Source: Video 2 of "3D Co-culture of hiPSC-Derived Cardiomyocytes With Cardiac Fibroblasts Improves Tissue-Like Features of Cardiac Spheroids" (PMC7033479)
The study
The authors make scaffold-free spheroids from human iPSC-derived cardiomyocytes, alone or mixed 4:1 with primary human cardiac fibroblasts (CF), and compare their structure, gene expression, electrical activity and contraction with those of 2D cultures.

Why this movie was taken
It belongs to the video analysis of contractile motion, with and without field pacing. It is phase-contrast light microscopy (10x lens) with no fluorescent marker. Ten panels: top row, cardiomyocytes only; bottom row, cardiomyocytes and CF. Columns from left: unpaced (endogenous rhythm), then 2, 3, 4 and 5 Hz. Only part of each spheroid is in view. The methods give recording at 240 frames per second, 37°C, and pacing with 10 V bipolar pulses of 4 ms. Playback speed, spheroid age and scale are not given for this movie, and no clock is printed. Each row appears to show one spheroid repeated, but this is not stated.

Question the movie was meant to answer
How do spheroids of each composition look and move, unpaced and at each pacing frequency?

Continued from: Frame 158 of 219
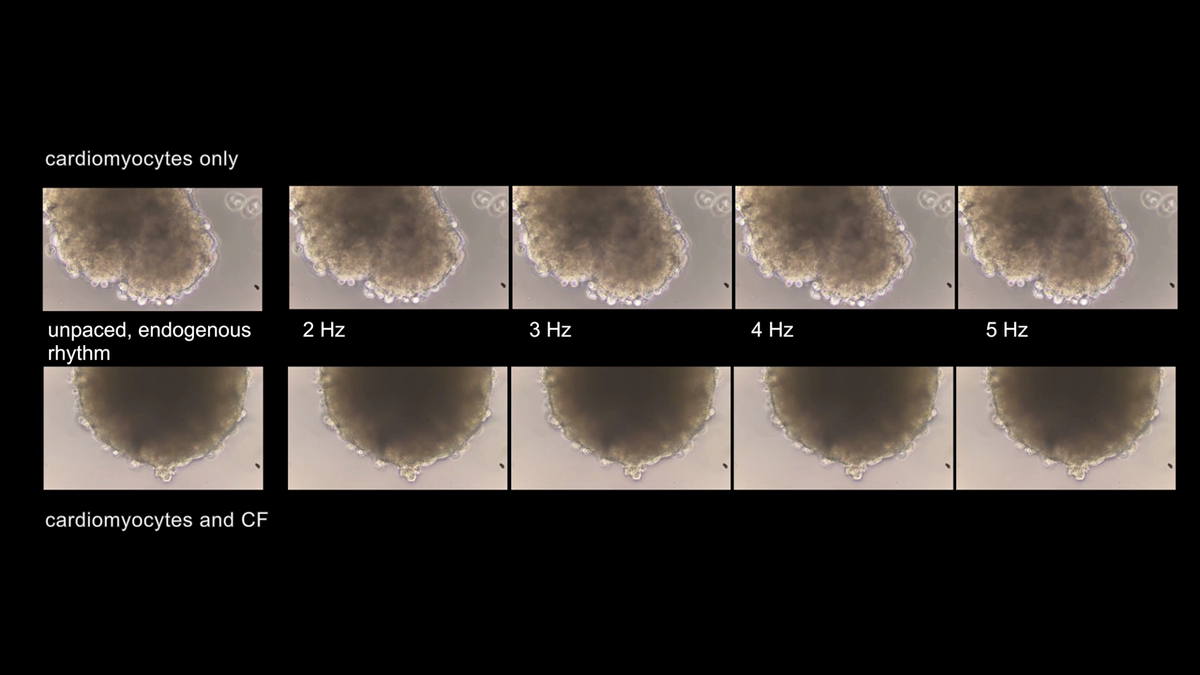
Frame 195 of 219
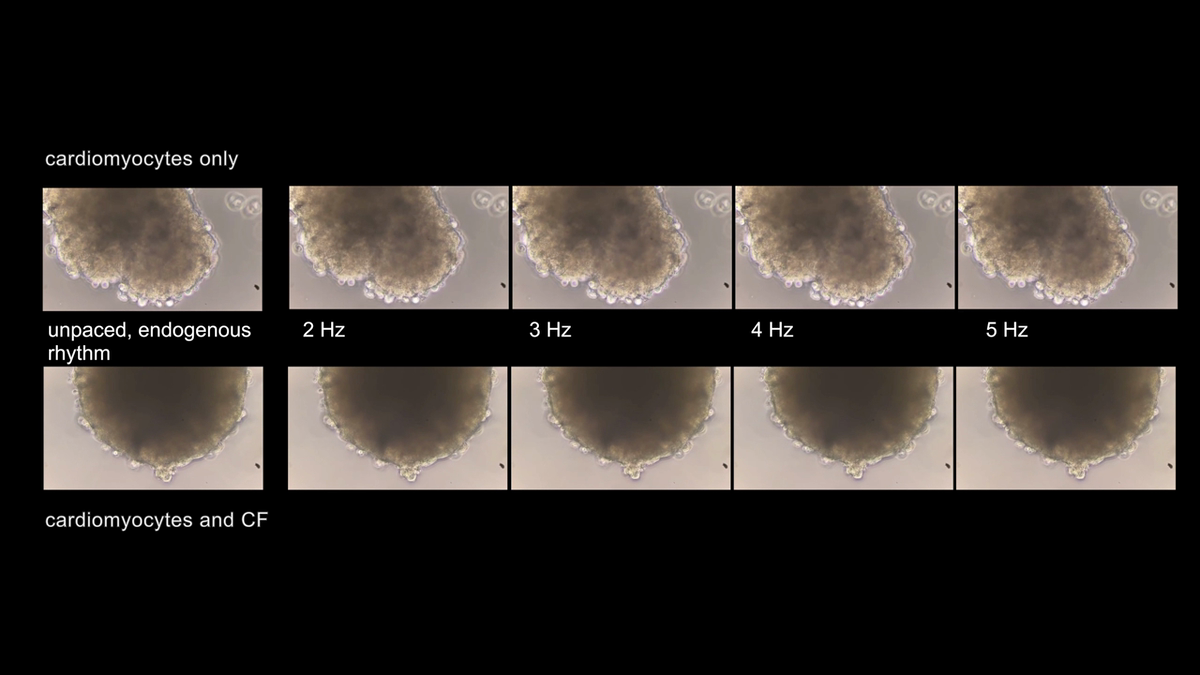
The cardiomyocyte-only tissue at 2 Hz is still beating and fully recovering. Its free lobe is out at frames 187 to 189, slides back over about three frames, then rests at the position it held at frame 158. The slower return again fits relaxation, which needs calcium to be pumped away, cross-bridges to release and elastic recoil to act. Its timing remains uneven: after a pause of almost 15 frames it beat near 164 with a larger stroke, then at intervals of about 12. Longer rest probably let the sarcoplasmic reticulum refill and release more calcium.

The mixed spheroid's rim moves inward at 189, after the lobe is already out, is drawn in furthest near 191 and is almost back by 193 to 194. It rests outward at 195, so its contraction is no longer than before, and its cycle of 12.6 frames is unbroken. This tissue keeps answering at 2 Hz while the other drifts against it.

Both tissues keep their contours, cleft, cluster and attached cells, so continued beating has caused no visible remodelling. At 3 to 5 Hz both still beat at the demanded rate, with strong and weak strokes alternating at 4 and 5 Hz only without fibroblasts.

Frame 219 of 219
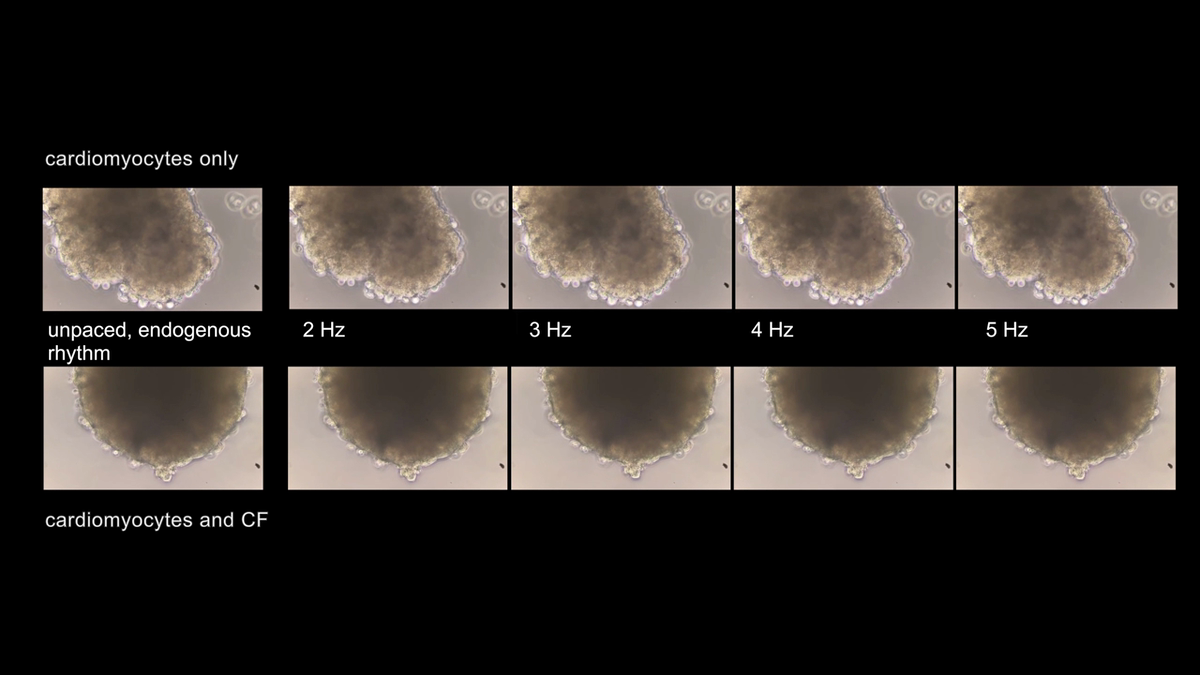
At 2 Hz, the cardiomyocyte-only tissue beats twice more and recovers fully. In the last stroke its lobe rests through frame 212, moves outward at 213, reaches its limit near 214 and regains its resting position by 217 to 218. This fast departure and slower return again fits abrupt calcium release followed by slower calcium removal and cross-bridge detachment. The beat comes almost 14 frames after the previous one, another pause after a run of shorter intervals, so its rhythm at 2 Hz stays uneven to the end.

The mixed spheroid's rim starts inward at 214, is furthest in at 216 and has almost regained its resting position by 219. It contracts and relaxes about two frames behind the lobe. Its dwell is only slightly longer than the lobe's, which fibroblast matrix, different attachment or viewing geometry could each explain.

At 3 to 5 Hz both tissues are still beating at the imposed rate, the cardiomyocyte-only lobe with alternating strokes at 4 and 5 Hz. Both tissues end with their architecture and attached cells preserved, showing no visible loss of integrity.

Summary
Cardiomyocytes in both spheroids beat as coupled tissue throughout: excitation would release calcium, drive actomyosin shortening, and be followed by calcium removal and elastic recoil. The cardiomyocyte-only tissue is lobed and bears many loose, rounded cells. The mixed tissue is smooth and opaque, perhaps through fibroblast-driven compaction.

The mixed rim contracts inward, by about 2% of the spheroid's width, and relaxes outward. The cardiomyocyte-only lobe moves outward abruptly and returns more slowly, so outward is probably its active phase, with hidden tissue pushing or tilting it. The debris stays fixed. Resting positions and architecture are the same at the end as at the start.

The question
The movie answers this well for rhythm. Unpaced, the cardiomyocyte-only tissue beats every 11.5 frames and the mixed tissue every 16. Taking the 2 Hz cycle of 12.6 frames as the clock, that is about 2.2 and 1.6 Hz, and playback is near real time at 25 frames per second.

At 3, 4 and 5 Hz both tissues beat every 8.4, 6.3 and 5.1 frames, matching the labels one to one without a missed beat. At 2 Hz the mixed rim is equally regular. The cardiomyocyte-only lobe averages the same rate, but its intervals vary from under 12 to almost 15 frames, so beat-by-beat capture there is doubtful. Pulses are unseen, but no looping was found.

From 2 to 5 Hz, stroke size falls to about half in both tissues and each stroke shortens. Other human cardiac microtissues with fibroblasts also contracted less and more briefly when paced at 3 Hz (PMC7290967). The mixed stroke is slightly longer, about 3.8 against 3.3 frames at half height at 2 Hz. With one spheroid of each kind apparently shown, no difference can yet be assigned to fibroblasts. Displacement is not force.

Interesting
First, the cardiomyocyte-only tissue alternates strong and weak beats at 4 and 5 Hz, the weak stroke about 0.65 and 0.6 of the strong at the tip. The mixed tissue stays within about 10%. Such alternans can arise when calcium release or the action potential has not recovered between beats (PMC8539281). Fibroblasts may improve recovery, or the two spheroids may simply differ. The alternation is clear, the cause is not; calcium and voltage imaging of replicates would test it.

Second, the cardiomyocyte-only tissue is paced at 2 Hz below its own rate. Its beats creep ahead of the 2 Hz cycle by about half a frame each, then a pause resets them, sometimes after a small shoulder in relaxation. Competition between its own pacemaker and the pulses would explain this. Confidence is moderate; recording the pulses alongside would settle it.

Third, loose rounded cells are abundant only on the cardiomyocyte-only spheroid, yet none visibly detach during beating. Fibroblast matrix may improve incorporation, or these cells may be dying. The difference is clear, but from one spheroid each. Viability and collagen staining, replicates and varied fibroblast fractions would test this.

